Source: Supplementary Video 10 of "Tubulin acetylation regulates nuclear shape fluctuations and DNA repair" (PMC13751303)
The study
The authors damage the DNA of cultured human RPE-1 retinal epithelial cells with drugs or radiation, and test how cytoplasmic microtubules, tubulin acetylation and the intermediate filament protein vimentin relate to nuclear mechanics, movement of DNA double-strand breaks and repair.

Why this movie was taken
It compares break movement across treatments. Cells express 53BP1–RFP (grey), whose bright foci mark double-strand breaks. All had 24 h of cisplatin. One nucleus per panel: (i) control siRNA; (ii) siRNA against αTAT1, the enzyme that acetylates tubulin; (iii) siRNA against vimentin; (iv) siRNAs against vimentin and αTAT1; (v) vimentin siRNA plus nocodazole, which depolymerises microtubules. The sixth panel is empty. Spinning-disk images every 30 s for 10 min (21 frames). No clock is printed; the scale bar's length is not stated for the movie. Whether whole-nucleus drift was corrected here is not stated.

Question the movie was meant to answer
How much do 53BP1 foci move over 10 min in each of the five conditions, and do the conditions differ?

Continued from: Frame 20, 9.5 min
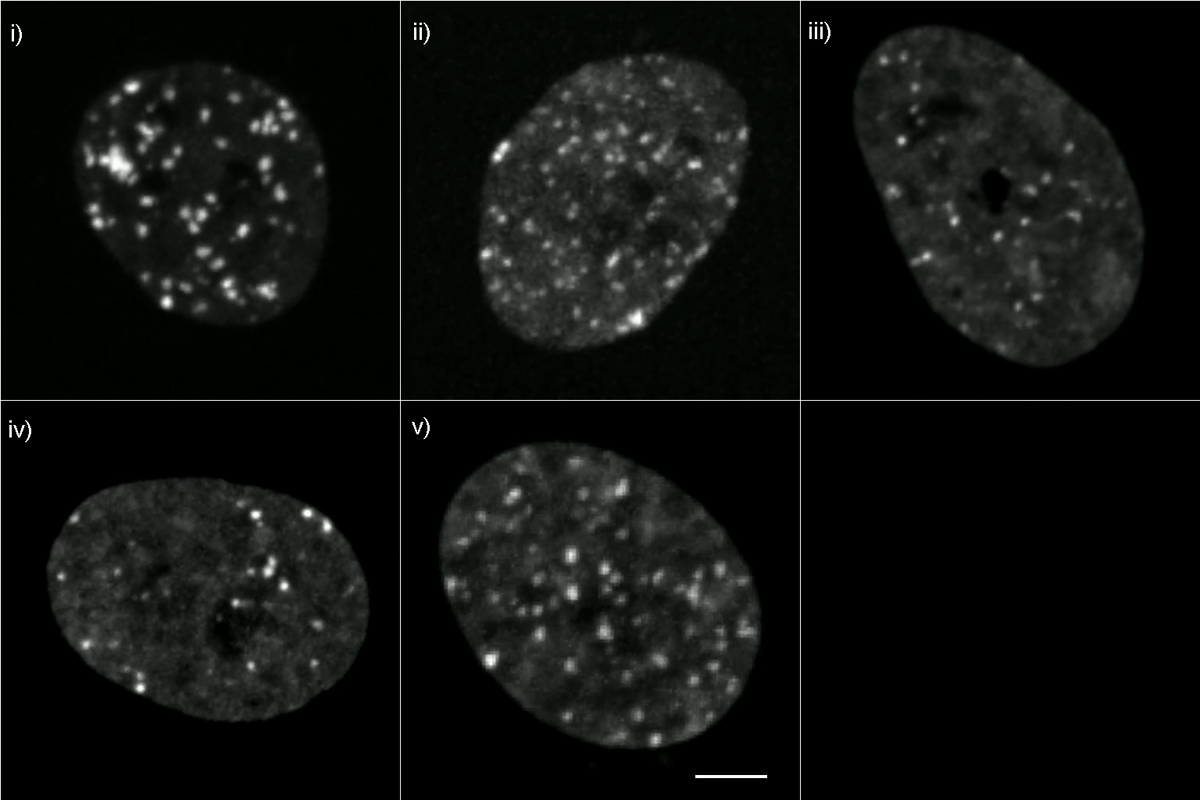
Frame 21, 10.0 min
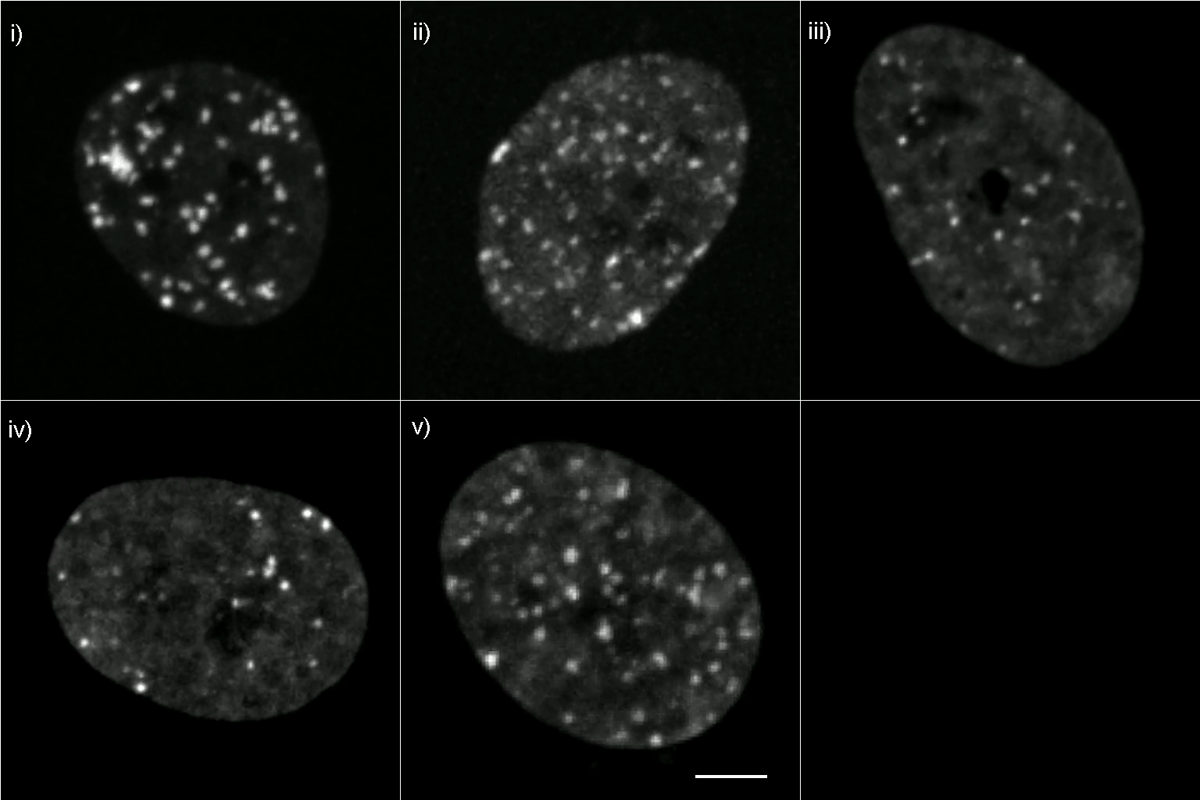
Damaged chromatin in most nuclei ends the recording as it began, jiggling in place. In the vimentin-depleted nucleus, the focus on the upper envelope reaches its brightest in this last frame, and the one near the central hole also remains at its peak. The focus beside the upper tip weakens slightly but still stands far above its early level. All three therefore persist, so they are not flicker; movement into the plane and new 53BP1 accumulation remain open. In the αTAT1-depleted nucleus, weak foci change brightness while the bright edge foci and the outline hold; a short rod in its upper interior has been there, on and off, since the start. The doubly depleted group still shows separate lobes, and the nocodazole pattern barely changes.

Over 10 min, most bright breaks kept their neighbours in all five nuclei, as expected for sites tethered in chromatin. With whole-nucleus shift and rotation removed, the typical focus ended only about an eighth to a third of a focus width from its starting place. The shift was largest in the doubly depleted nucleus and smallest in the control, but the doubly depleted nucleus also narrowed by about 4% in area, which moves foci without any chromatin mobility. The control turned by about 2° in all. One nucleus per condition cannot show whether microtubule acetylation or vimentin alters mobility.

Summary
Cisplatin crosslinks DNA, and in other work forks that meet crosslinks can collapse into double-strand breaks. 53BP1 gathers on the chromatin flanking breaks, so its foci report how damaged chromatin moves. Thermal and ATP-dependent motion jiggle it, while the polymer and lamina restrain it. Microtubules may add force from outside, and vimentin may buffer it, but neither is labelled here. In BRCA1-deficient mouse fibroblasts given a PARP inhibitor, nocodazole and taxol both reduced 53BP1 focus mobility over 10 min [PMC12174318].

All five nuclei carried foci at 0 min, and most bright foci kept their neighbours to 10 min. In the doubly depleted nucleus, a slanted pair of foci beside the dark, probably nucleolar region swung upright between about 4 and 7 min and leaned partly back by 8.0 min. This nucleus also narrowed from its lower-left side by about 4% in area. In the vimentin-depleted nucleus, three foci came into view after about 6.5 min and persisted to the end, and a bright edge focus moved about one focus width. The control turned by about 2°. The mean 53BP1 signal fell by about 23 to 33% in every nucleus, which fits bleaching, so fading of weak foci is not evidence of repair.

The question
The movie answers this partly. With whole-nucleus shift and rotation removed, the median focus ended about 0.13 focus widths from its start in the control, 0.2 with αTAT1 loss, 0.26 with vimentin loss, 0.37 with both lost, and 0.15 with vimentin loss plus nocodazole. In these five nuclei breaks therefore moved least in the control and most in the doubly depleted nucleus, with the nocodazole nucleus near the low end. The order survives scaling to nuclear size, with the doubly depleted nucleus at about 1.1% of the nuclear diameter and the control at 0.6%. It shrinks to a small spread once nuclear narrowing is also allowed for, so much of the extra motion in the doubly depleted nucleus is deformation. A control nucleus in a companion movie reached about 1.1%, as high as the doubly depleted nucleus here, so variation between nuclei is as large as the differences between treatments. The movie does not establish that conditions differ, or that nocodazole reverses any effect of vimentin loss. Focus density varies, and the nocodazole panel looks more coarsely sampled. Deformation-corrected tracking across many cells is needed.

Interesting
1. The vimentin-depleted nucleus has a sharp central void, as dark as the cytoplasm, from 0 to 10 min. It could be an envelope invagination or channel rather than a nucleolus; such invaginations accompany microtubule-dependent break mobility in other cells [PMC12174318]. Confidence is low to moderate, because the display cuts dim signal to black. Z-stacks with lamin, nucleolar and tubulin markers would distinguish these, and many cells would show whether vimentin loss matters.

2. In the same nucleus, a focus about two focus widths from the void appears at about 6.5 min and brightens until 10 min. Foci beside the upper tip (from about 7 min) and on the upper envelope (from about 8.5 min) follow. Persistence rules out flicker, but movement into focus is at least as likely as new 53BP1 accumulation, since this nucleus also narrowed by about 2% in area. Confidence is low. Fast volumetric imaging with a second break marker would test it.

3. Lamina attachment might restrain peripheral breaks, but the movie gives no consistent support. Edge foci moved slightly less than interior ones in the control, αTAT1-depleted and doubly depleted nuclei, the same in the nocodazole-treated nucleus, and more in the vimentin-depleted nucleus, where few edge foci could be followed. Confidence is low. Tracking by distance from the lamina within many nuclei, with and without lamin A/C depletion, would test it.

